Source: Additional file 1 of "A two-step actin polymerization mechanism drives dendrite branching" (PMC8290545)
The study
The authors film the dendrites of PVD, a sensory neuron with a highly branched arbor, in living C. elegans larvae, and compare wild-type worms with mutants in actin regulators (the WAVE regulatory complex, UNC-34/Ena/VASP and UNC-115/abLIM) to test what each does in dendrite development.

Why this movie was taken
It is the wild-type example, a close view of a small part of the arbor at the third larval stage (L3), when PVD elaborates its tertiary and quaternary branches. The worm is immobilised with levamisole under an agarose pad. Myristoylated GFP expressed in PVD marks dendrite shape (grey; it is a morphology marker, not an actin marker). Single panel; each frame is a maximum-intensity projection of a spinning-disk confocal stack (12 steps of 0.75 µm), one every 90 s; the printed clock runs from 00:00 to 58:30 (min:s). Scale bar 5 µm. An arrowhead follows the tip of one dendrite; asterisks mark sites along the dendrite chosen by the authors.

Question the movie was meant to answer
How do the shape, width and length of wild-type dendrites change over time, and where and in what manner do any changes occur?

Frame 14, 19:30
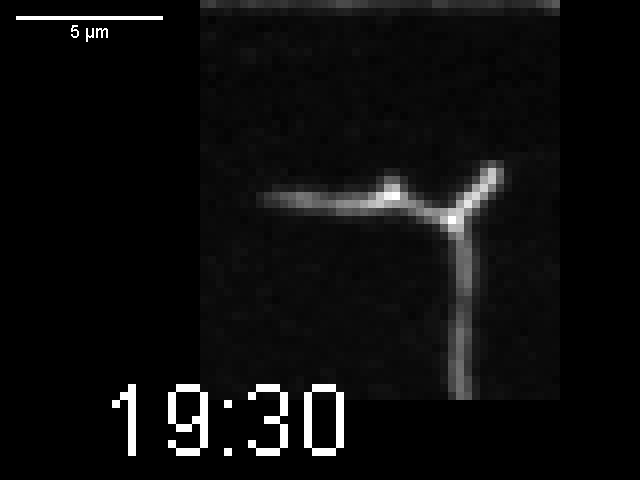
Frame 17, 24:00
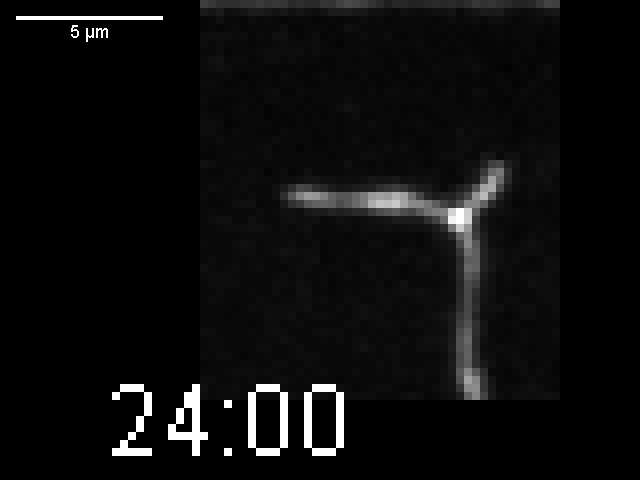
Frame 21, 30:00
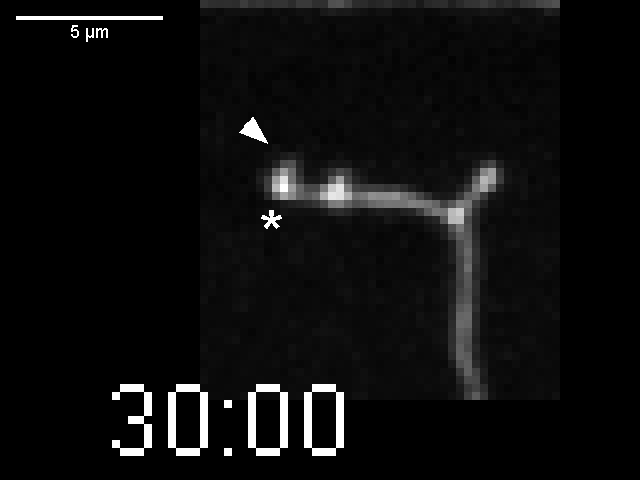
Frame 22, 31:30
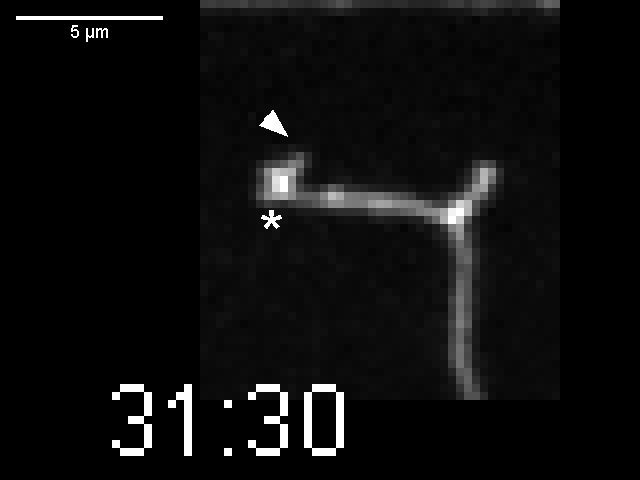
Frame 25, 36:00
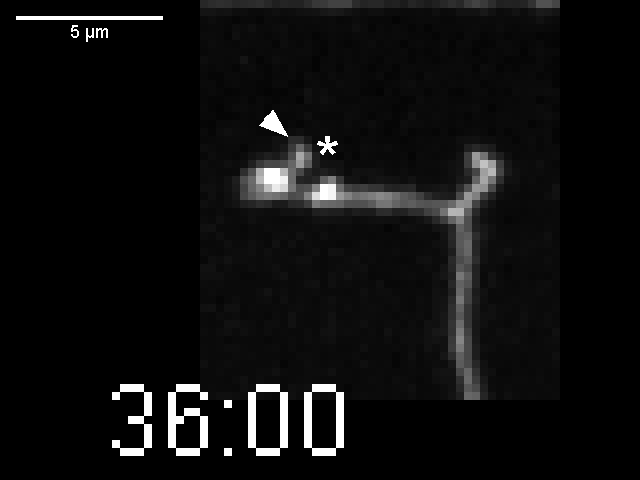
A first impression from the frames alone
A nearly smooth shaft breaks into a row of swellings within 90 s, and the outer two become the budding sites. Seen: at 25:30 the tertiary branch is fairly even, with one gentle maximum near 2.4 µm. At 27:00 it carries separate accumulations at the tip, a little over 4 µm and about 2.4 µm from the junction, roughly 1.5-2.5 µm apart. The tip site then makes the quaternary branch and the next one makes the repeated buds. Inference: near-simultaneous beading looks more like a shape instability of a membrane tube (pearling, driven by a change in tension, osmotic state or cortex) than delivery of one packet. If so, mechanics could nominate sites and actin plus adhesion could choose among them. Established: thin membrane tubes and neurites can pearl when tension or osmotic conditions change. The existing explanation of local stocking does not predict several sites appearing together.

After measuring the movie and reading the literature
Two dendrite swellings appear together, probably by chance
In one growing worm dendrite, two swellings that later sprout side branches appear in the same 90-second step, but the third "bead" was already there and the timing is no more than chance would give, so the known actin-dependent swellings fit better than a thin tube breaking into beads.

No test available here can show why the swellings form: this movie has no actin label, no change of tension, 90 s sampling and pixels too large to measure shaft radius. What can be tested is whether the row of beads exists and whether its timing is unusual.

PVD builds its tree by making small swellings on existing dendrites and sending filopodia from them. The first reader saw a smooth branch become a row of beads and proposed that a mechanical instability nominates branch sites.

In one branch of one worm, two of the three claimed beads are new. Between frames 18 and 19 maxima appear at 4.1 and 5.7 µm from the junction, well above earlier fluctuations, and both sites later bud. The third, at 2-3 µm, is present in nearly every frame from the start and is shrinking. Discrete spots came and went earlier. The 4.1 µm bead nearly disappears one frame later and then flickers. The adjoining stem does not bead.

The coincidence is ordinary. One interval of 39 contains two onsets, with about three expected; two branches in the whole-worm movie also match chance. A shift test on the two sites agrees: observed coincidences 1, 1 and 0 against null means 1.0, 0.6 and 0.4. Numbers are small, so modest coordination is not excluded.

At that step 45 units are lost near the old accumulation and 116 gained at the two sites, so redistribution alone is insufficient. The implied speed, 1.1 µm/min, resembles actin blobs in fly dendrites, which stall and precede branches, but no movement is seen, and the old site does not trade with the others afterwards.

The paper supplies the positive case. Swellings contain F-actin before branching, keep normal numbers without UNC-34 or UNC-115 and fall about threefold without GEX-3; Fig. S1 plots their timing at tips only. WAVE loss might also change tension, so pearling remains possible at about 7%. Pearling is known in mouse axons at a much smaller scale (abstract only).

After they form, the two sites tend to change in opposite directions. This holds with separated windows (r -0.63, p 0.003) and weakens to -0.41 to -0.47 when buds are included, but vanishes in a short box fixed to the junction (-0.09). It is a lead from one branch, not a finding.

That swellings become bud sites is already reported, and Fig. 1A marks several at once. Imaging every 2-5 s with membrane, cytosol and actin markers would decide the cause. I score the finding low.

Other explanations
1. Pearling / tube instability, about 7%. Needs bead spacing against radius (cannot be run at 0.27 µm pixels), fast imaging and tension change (not available). For: two sites in one interval, a neighbouring loss. Against: third site is old and shrinking; the 4.1 µm bead nearly vanishes next frame; the stem does not bead; the spacing narrows from about 1.6 to 1.1-1.6 µm and varies; synchrony is at chance. gex-3 loss of swellings argues against pure mechanics but could alter tension.
2. A single moving packet, stalling or splitting, about 10%. For: a 1.7 µm shift in 90 s would be 1.1 µm/min, within the 0.9-1.9 µm/min of fly actin blobs. Against: no movement seen between frames; gain exceeds loss.
3. Focus, motion or brightness artefact, about 4%. Against: same sites recur for 30 min; stem unchanged. For: +13% total signal.
4. Handling stress (levamisole, agarose, light), about 4%. Against: beads come and go and branches grow from them. No unhandled control exists.

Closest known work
Nearest opened: PMC8290545 (source): same swellings as bud sites, actin and WAVE dependent. PMC6168249 (opened): Drosophila class IV da dendrites; actin blobs move both ways, mostly 0.9-1.9 µm/min, a splitting event in 42% of dendrites in 10 min, and a blob sits at 83% of new branch sites beforehand. Same logic of site choice; different species and an F-actin label. What is left as new: nothing established; only the tentative opposite fluctuation of two neighbouring sites.
Abstract only: PMC11706780 (membrane mechanics set about 200 nm pearls in mouse axons); PMC12114523 (axon calibre changes in zebrafish); PMC6370339 and PMC10411975 (TIAM-1/actin and HPO-30/WAVE in PVD branching).

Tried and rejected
Three-bead simultaneity: rejected. Excess synchrony: not found with a Poisson expectation on 3 wild-type branches or a circular-shift null on this branch; at threshold 0.5 the site-based rule misses the frame 18-19 event, at 0.3 and 0.4 it finds it. File 4 kymographs are noisy and other branches cross them; its dorsal branch has 2 intervals with three onsets, which I did not verify by eye. Window-crosstalk explanation of the alternation: separating the windows strengthened it (-0.51 to -0.63), but boxes fixed to the junction gave -0.09 (p 0.69), -0.41 (0.07), -0.45 (0.04), -0.47 (0.03) as height grew; the tallest lose many masked blocks. The correlation of site fractions (-0.86) is ignored because fractions of one total are forced to oppose. Donor role of the 2-3 µm site after frame 19: not supported. UNC-34 at 15 s (file 6): bright at one marked site in frames 13-15, but that site had budded earlier, so order could not be settled.

